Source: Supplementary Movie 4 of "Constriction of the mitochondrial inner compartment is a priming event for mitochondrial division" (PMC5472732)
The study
The authors film mitochondria in living cultured neurons and cell lines, and test how changes in the shape of the mitochondrial matrix relate to mitochondrial division.

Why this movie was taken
It compares mitochondria with the endoplasmic reticulum (ER) in a rat cortical neuron (4 days in vitro) that also expresses DN-Drp1, a GTPase-defective mutant that inhibits the division protein Drp1. Red (MITO) is DsRed-mito in the mitochondrial matrix; green (ER) is fluorescently tagged Sec61b (called YFP or GFP in different places). Left: red alone. Right: red and green merged. The white box marks the same stretch in both; the graphs below plot intensity along it, matrix alone at left, matrix (red) and ER (green) at right. The left line is yellow in some frames and red in others; the meaning is not stated. Confocal images, each projected from four Z-sections, taken every 10 s; the printed clock runs from 0 to 190 s in the frames supplied. No scale bar is shown.

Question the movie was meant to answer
Does the shape of the mitochondrial matrix change over time, and how do any changes relate in position to the ER?

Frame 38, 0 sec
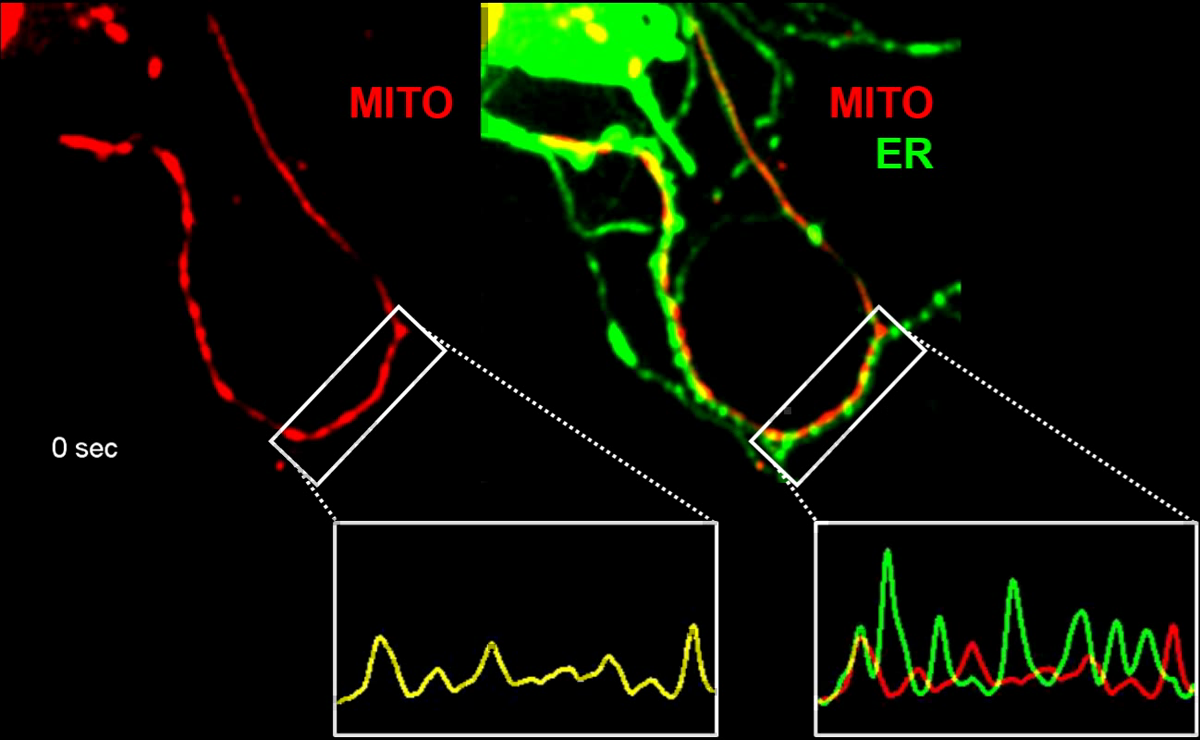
The neuron's mitochondria lie as long, thin threads in neurites curving away from the cell body, and ER tubules run beside them. DsRed-mito fills the matrix, the compartment inside the inner membrane, while Sec61b marks ER membrane, densest in the soma and continuing into the neurites as beaded strands. In other cells, ER tubules cross or wrap mitochondria where they narrow, and Drp1 assembles there to drive division. DN-Drp1 should cripple that step, and the unusually extended threads fit blocked division, though there is no control neuron here for comparison. The experiment can therefore ask whether the matrix still narrows when Drp1 is inhibited, and whether it does so next to ER.

At the start, the matrix already varies along its length: swellings alternate with thinner, dimmer stretches, but within the boxed segment the signal stays continuous, with only modest peaks and dips. Several ER peaks fall in or beside matrix dips, yet one coincides with a matrix peak at the segment's somaward end and another nearly does farther along, so the match is partial. A dip probably means a thinner matrix, although a tilt out of focus could also dim it. One frame cannot show whether these dips are stable or changing.

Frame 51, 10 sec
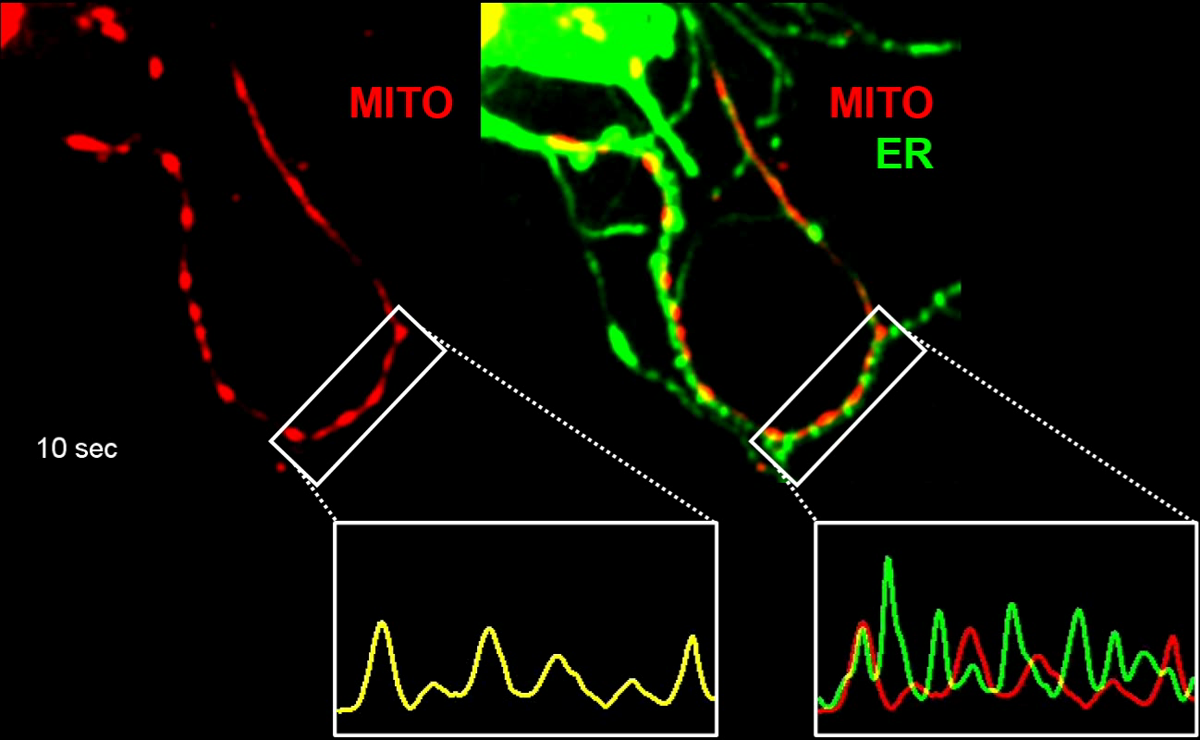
Within 10 s the matrix breaks up into beads. Along the neurite leaving the soma, the near-continuous thread becomes a row of swellings joined by faint or undetectable matrix, and the thread in the far arm also grows uneven as its upper end, the one away from the box, draws back. In the boxed segment several peaks rise while troughs between them deepen, so matrix content has probably been squeezed from narrowing sites into neighbouring swellings; focus loss or bleaching would not readily raise peaks.

The ER strand keeps nearly the same peak positions, so the matrix has reshaped against a mostly stationary ER. All five main troughs now lie on or just beside ER peaks, including one where a matrix peak nearly matched ER at 0 s. The reverse does not hold: the somaward swelling and a small distal one each coincide with an ER peak, so ER does not narrow the matrix everywhere it lies.

Narrowing this fast despite DN-Drp1 suggests a process acting on the inner membrane, perhaps ion-driven; in other cells calcium influx can bead mitochondria within seconds without the usual fission machinery (PMC13627768). Residual Drp1 activity or a response to the imaging light remains possible. Without an outer-membrane marker, the gaps do not demonstrate division.

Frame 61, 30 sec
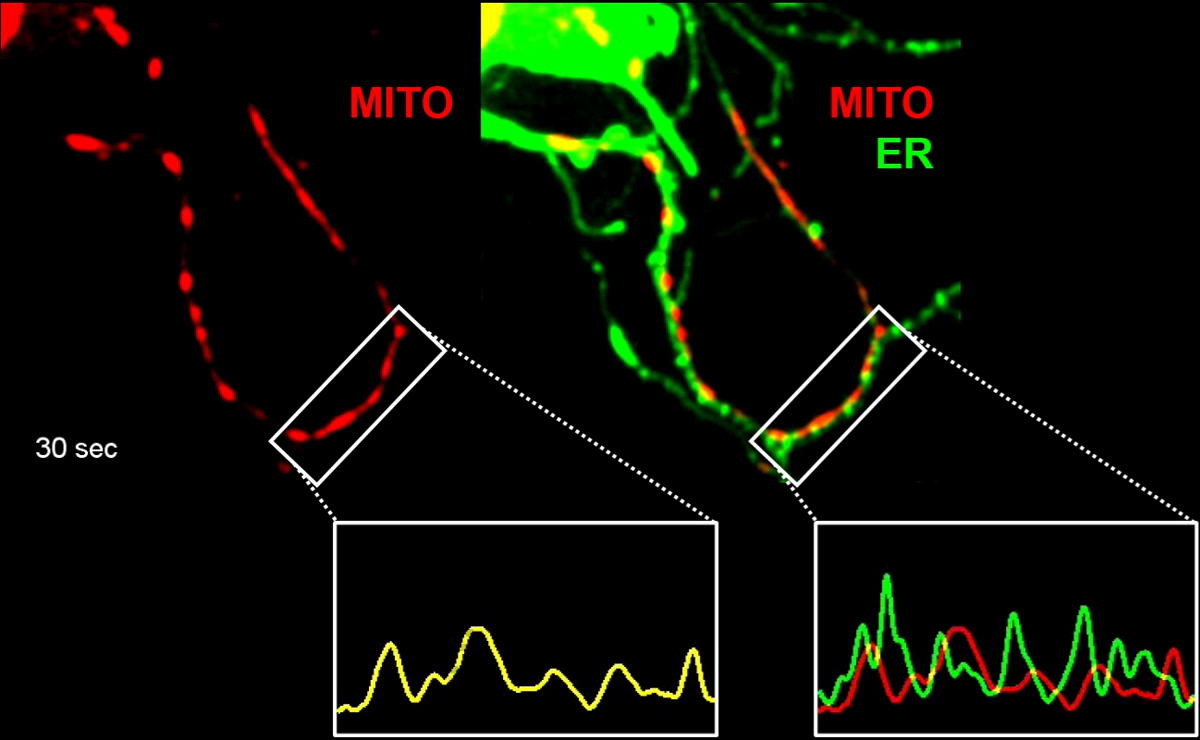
The beaded matrix now persists and is remodelled rather than snapping back. At 20 s its necks match the ER closely: all five main troughs in the boxed segment sit almost exactly on ER peaks. Swellings along the neurite nearest the soma hardly move, but in the box the second swelling first rises, then by 30 s becomes lower and broader and spreads toward the soma. The somaward peak falls and its neighbouring trough partly refills, while a small peak farther along grows. Matrix content is probably shifting between swellings as some necks widen, which suggests that narrowing there is at least partly reversible and not a completed cut.

The main ER peaks hold position, so the moving matrix loosens the match. By 30 s three troughs have slipped to the somaward side of their ER peaks, and the broad swelling spreads toward one of those peaks. The somaward swelling that overlapped ER now sits between two ER peaks, and the growing one does too. ER may help to place a neck when it forms, but it does not hold it there.

In the far arm, the thread's upper end keeps receding while its lower end brightens and hardly shifts, so the thread is shortening, by about a third since 0 s, more than it slides along the neurite. The faint link below it dims further, without proving division.

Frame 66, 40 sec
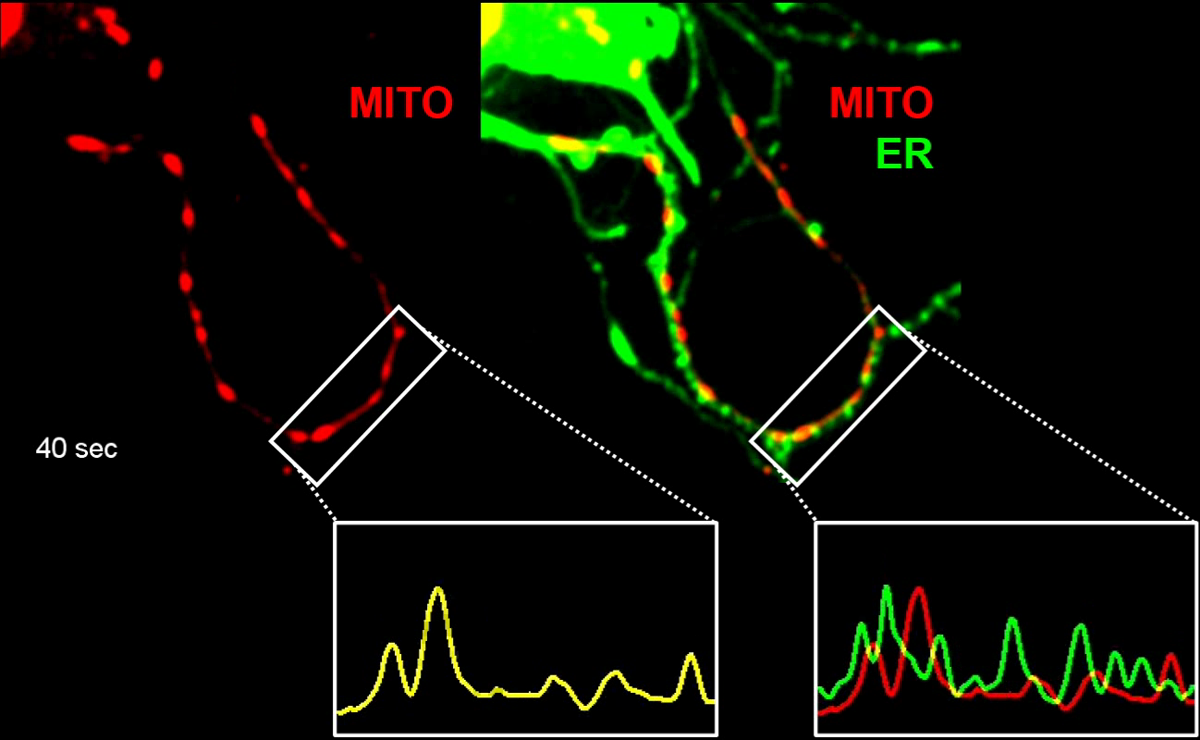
The matrix in the boxed segment gathers into a compact swelling: the broad swelling disappears, and a tall, narrow one stands nearer the soma, where only a small shoulder lay before. The stretch it left flattens to a thin, dim thread, while the end swelling and the more distal ones barely move. The whole mitochondrion therefore probably did not slide; matrix content more likely flowed through a neck still open between the two sites, though a travelling bulge would look the same at 10 s sampling.

The main ER peaks stay put, so the swelling has passed from one side of an ER peak to the other and now sits between two. That improves the alternation of matrix and ER here, but it also means this ER site is not a fixed barrier. The long emptied stretch spans ER-rich and ER-poor places alike.

In the far arm, the smoother thread of 30 s now resolves into distinct swellings with thin links, so constriction is spreading or renewing there, still without evidence of division.

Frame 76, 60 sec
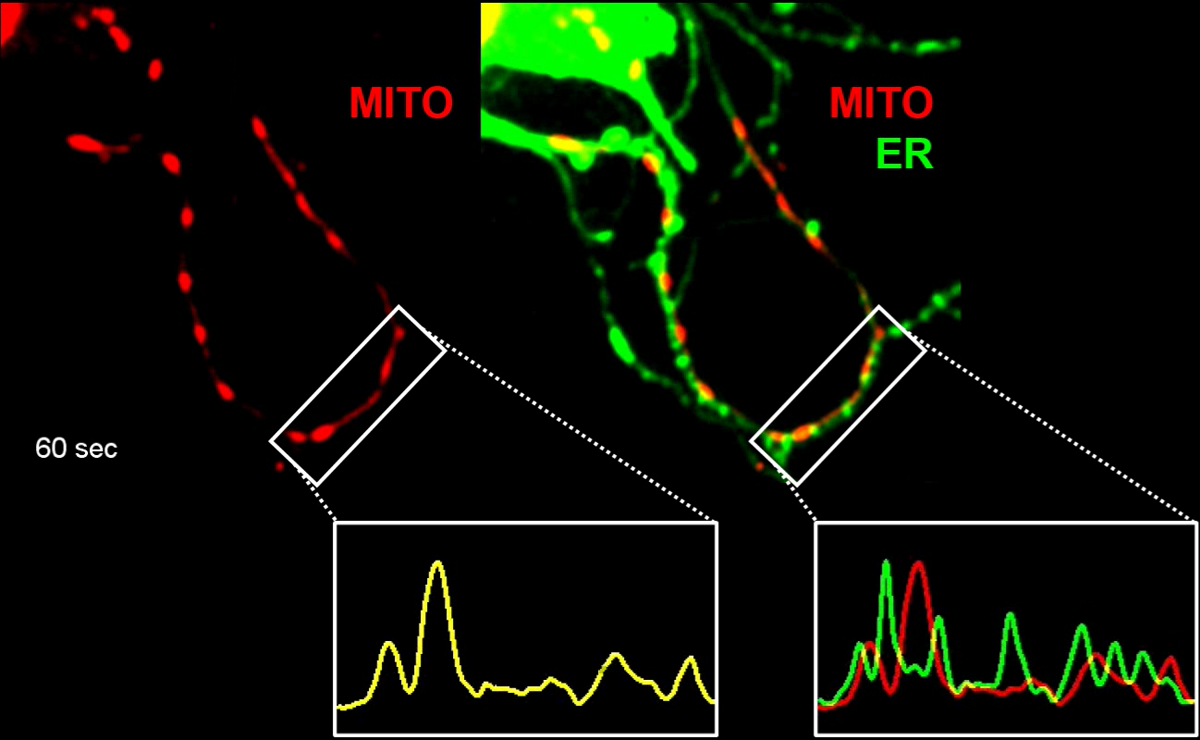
The beaded pattern is now mostly holding, while its swellings coarsen. Along the neurite nearest the soma, two closely spaced swellings become one by 50 s: the bead nearer the soma fades away while its neighbour keeps its place and brightens slightly. Their matrix probably drained together through an open neck, which argues against a completed cut there, although rapid fusion or one bead losing signal could look similar.

In the boxed segment, the compact swelling stays in place and its peak creeps up at each step, although a rise this small could reflect how the graph is scaled. A lower, more distal swelling broadens and grows, while the thin stretch between them dims further. Matrix is thus probably still being redistributed locally, more slowly than in the earlier jump.

The ER keeps its main positions, and the large swelling remains flanked by two ER peaks, with little change in the ER signal within it. The distal swelling also lies between two ER peaks. Yet much of the thin stretch has little ER, so ER proximity alone does not explain where matrix narrows.

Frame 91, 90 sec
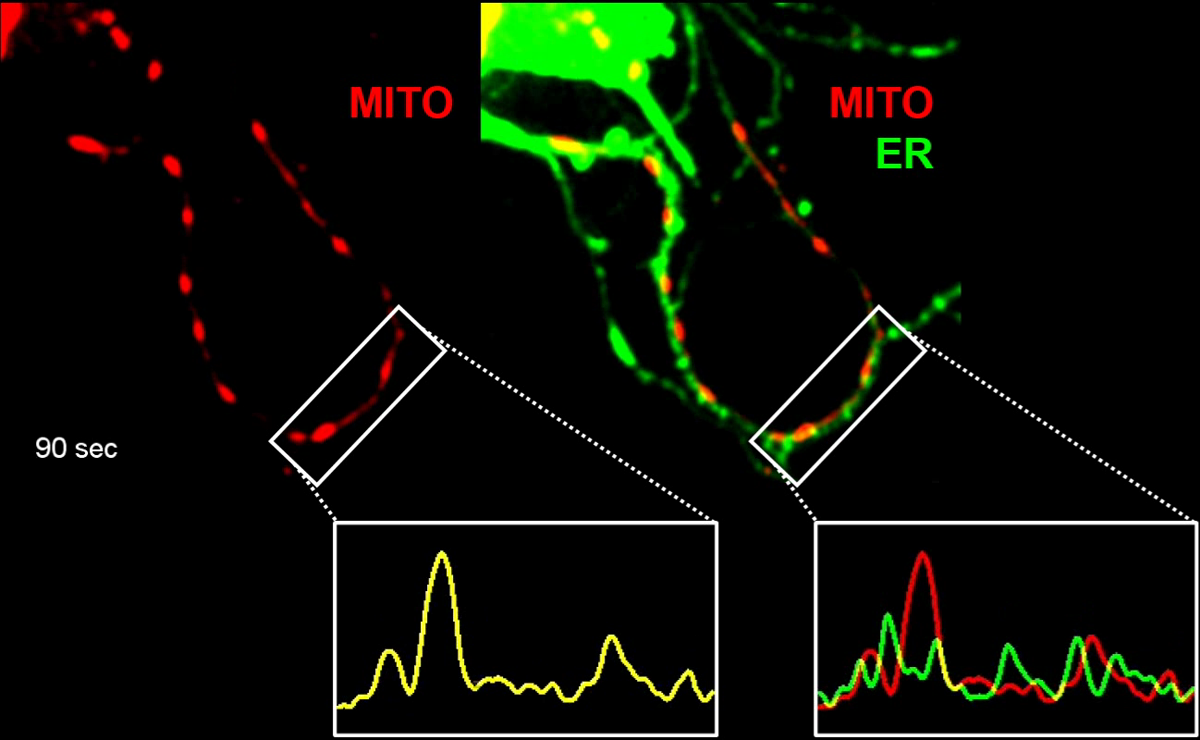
The beaded matrix has largely settled, with slow local redistribution replacing the abrupt jumps of the first 40 s. In the boxed segment the large swelling stays in place and barely changes, while the more distal one becomes taller and the swelling at the far end shrinks. Matrix has probably drained from the end swelling into its neighbour, although that end could also be tilting out of focus. In the far arm, links between swellings thin further and the faint strand below condenses into a small bead by 90 s, so reshaping continues there.

ER peaks in the box keep their positions but fall together, most strongly the tallest, which points to bleaching or focus drift more than ER withdrawal. The large swelling stays between two ER peaks; the distal one still overlaps its somaward ER neighbour. In the far arm a round, Sec61b-bright body moves: it sits against the lowest swelling until 80 s, when a second copy appears beside the next swelling, and by 90 s only that displaced copy remains, just off the thread. It was probably caught in transit between optical sections. The swelling it left is still compact at 90 s, so contact with that body was not needed to maintain it over this interval. Persistent thin necks still do not show division.

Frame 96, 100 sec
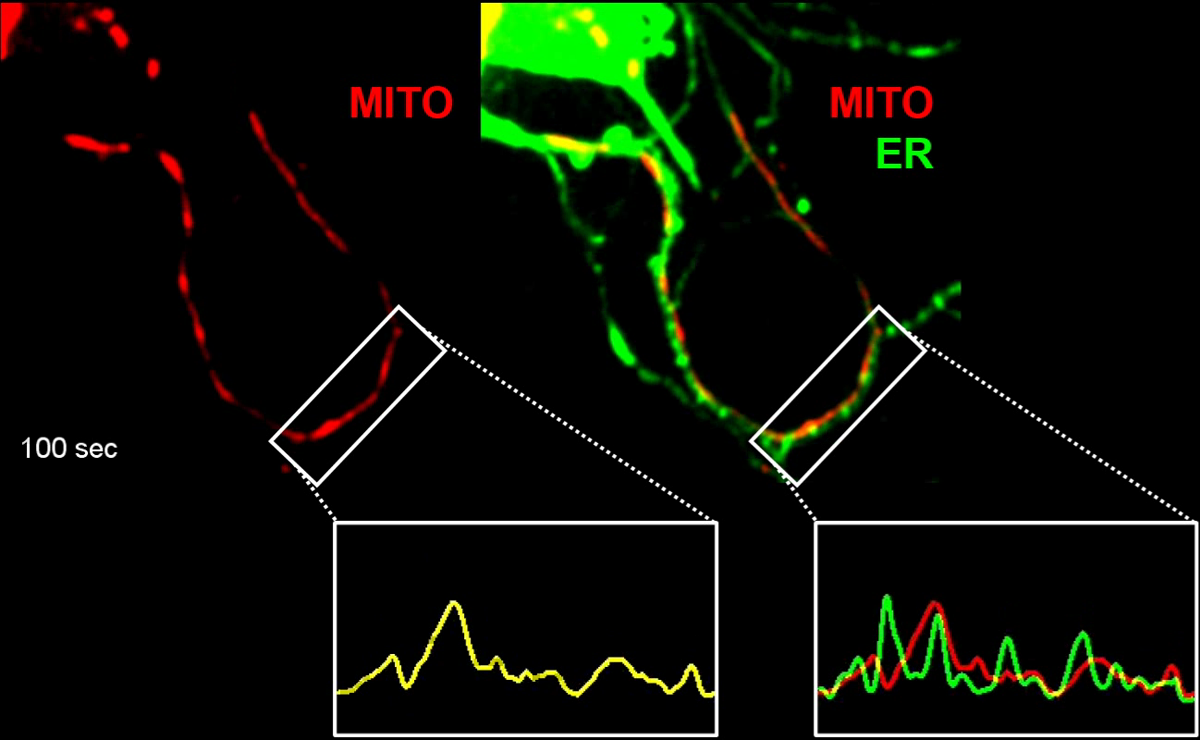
The matrix rapidly relaxes, reversing much of its beading within 10 s. Along the neurite nearest the soma, round swellings stretch into spindles joined by visible matrix, and the far arm's beads merge into a smoother thread whose upper end lengthens. In the boxed segment, the tall swelling falls and broadens distally while the adjoining thin stretch partly refills, as expected if matrix flows back through reopened necks. So many links returning together fits reversible constriction better than repeated division and fusion, although some gaps persist, including one in the far arm.

Synchrony across separated stretches suggests a shared trigger, perhaps a change in ions, but none is measured here.

ER peaks hold position and partly regain height, making focus drift likelier than bleaching for their earlier fall. The matrix still dips at the tallest ER peak, yet its main swelling now overlaps the next one, so nearby ER alone does not keep the matrix narrow.

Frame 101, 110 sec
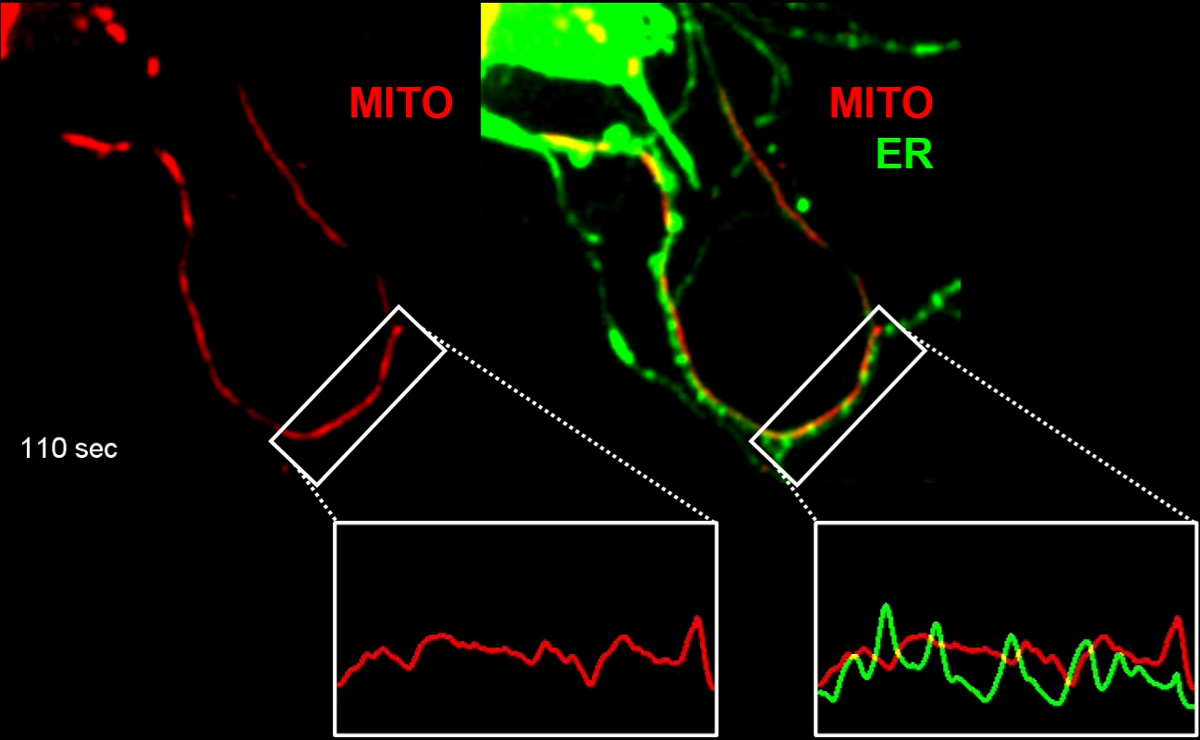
The matrix completes its relaxation, returning to a nearly uniform thread in the boxed segment. The dominant swelling flattens into a long plateau while the thin stretch beyond it refills, as expected if matrix spreads through open necks; bleaching would not raise the stretch that was dim. The spindles nearest the soma merge into a smoother thread, so their narrow links were probably never cut. A peak grows at the distal end, and faint gaps remain beside the box and in the far arm.

The far arm's thread extends its upper end while its lower end hardly moves, and becomes slimmer and more even. Shortening with beading and lengthening with relaxation therefore look like two sides of one shape change.

The ER peaks stay in place throughout, so large ER movements did not release the matrix. Shallow dips remain at or near three ER peaks, including the tallest, but the second tallest lies against the plateau. ER may bias where narrowing occurs, but its presence does not impose it.

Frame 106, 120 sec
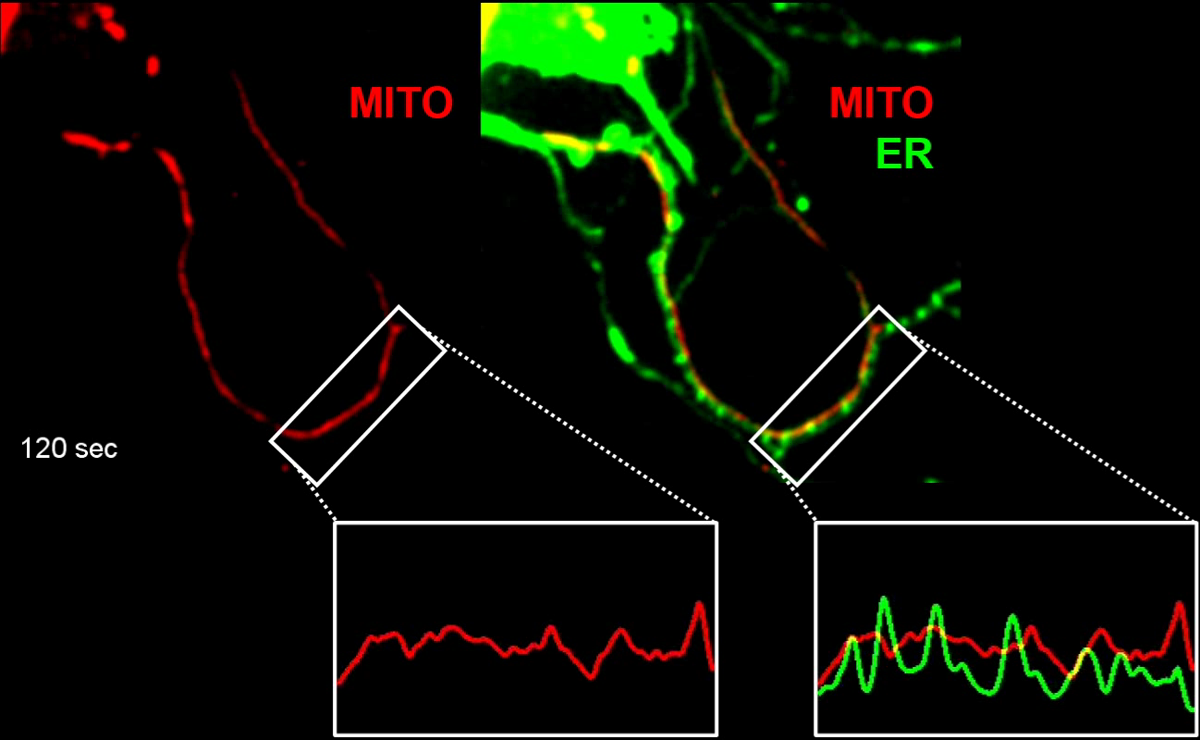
The matrix holds its relaxed, thread-like form, with only small adjustments since 110 s, so the thread is a state that lasts at least 10 s and not just a moment between shapes. In the boxed segment the somaward end of the long plateau fills in slightly and the thread stays nearly even, while the neurite nearest the soma smooths a little further, as expected if the last of the old swellings spread through open matrix. The far arm's thread again lengthens at its upper end while its lower end stays put, and looks slimmer, so elongation continues with relaxation. The short strand below it also reaches slightly toward it, but the gap between them remains, with no evidence of rejoining.

The ER peaks keep their places. The second tallest now coincides with a low matrix crest, while a shallow dip lies just distal to the tallest. The deepest remaining dip sits on the flank of another ER peak. With the matrix this even, ER position predicts its remaining unevenness only loosely.

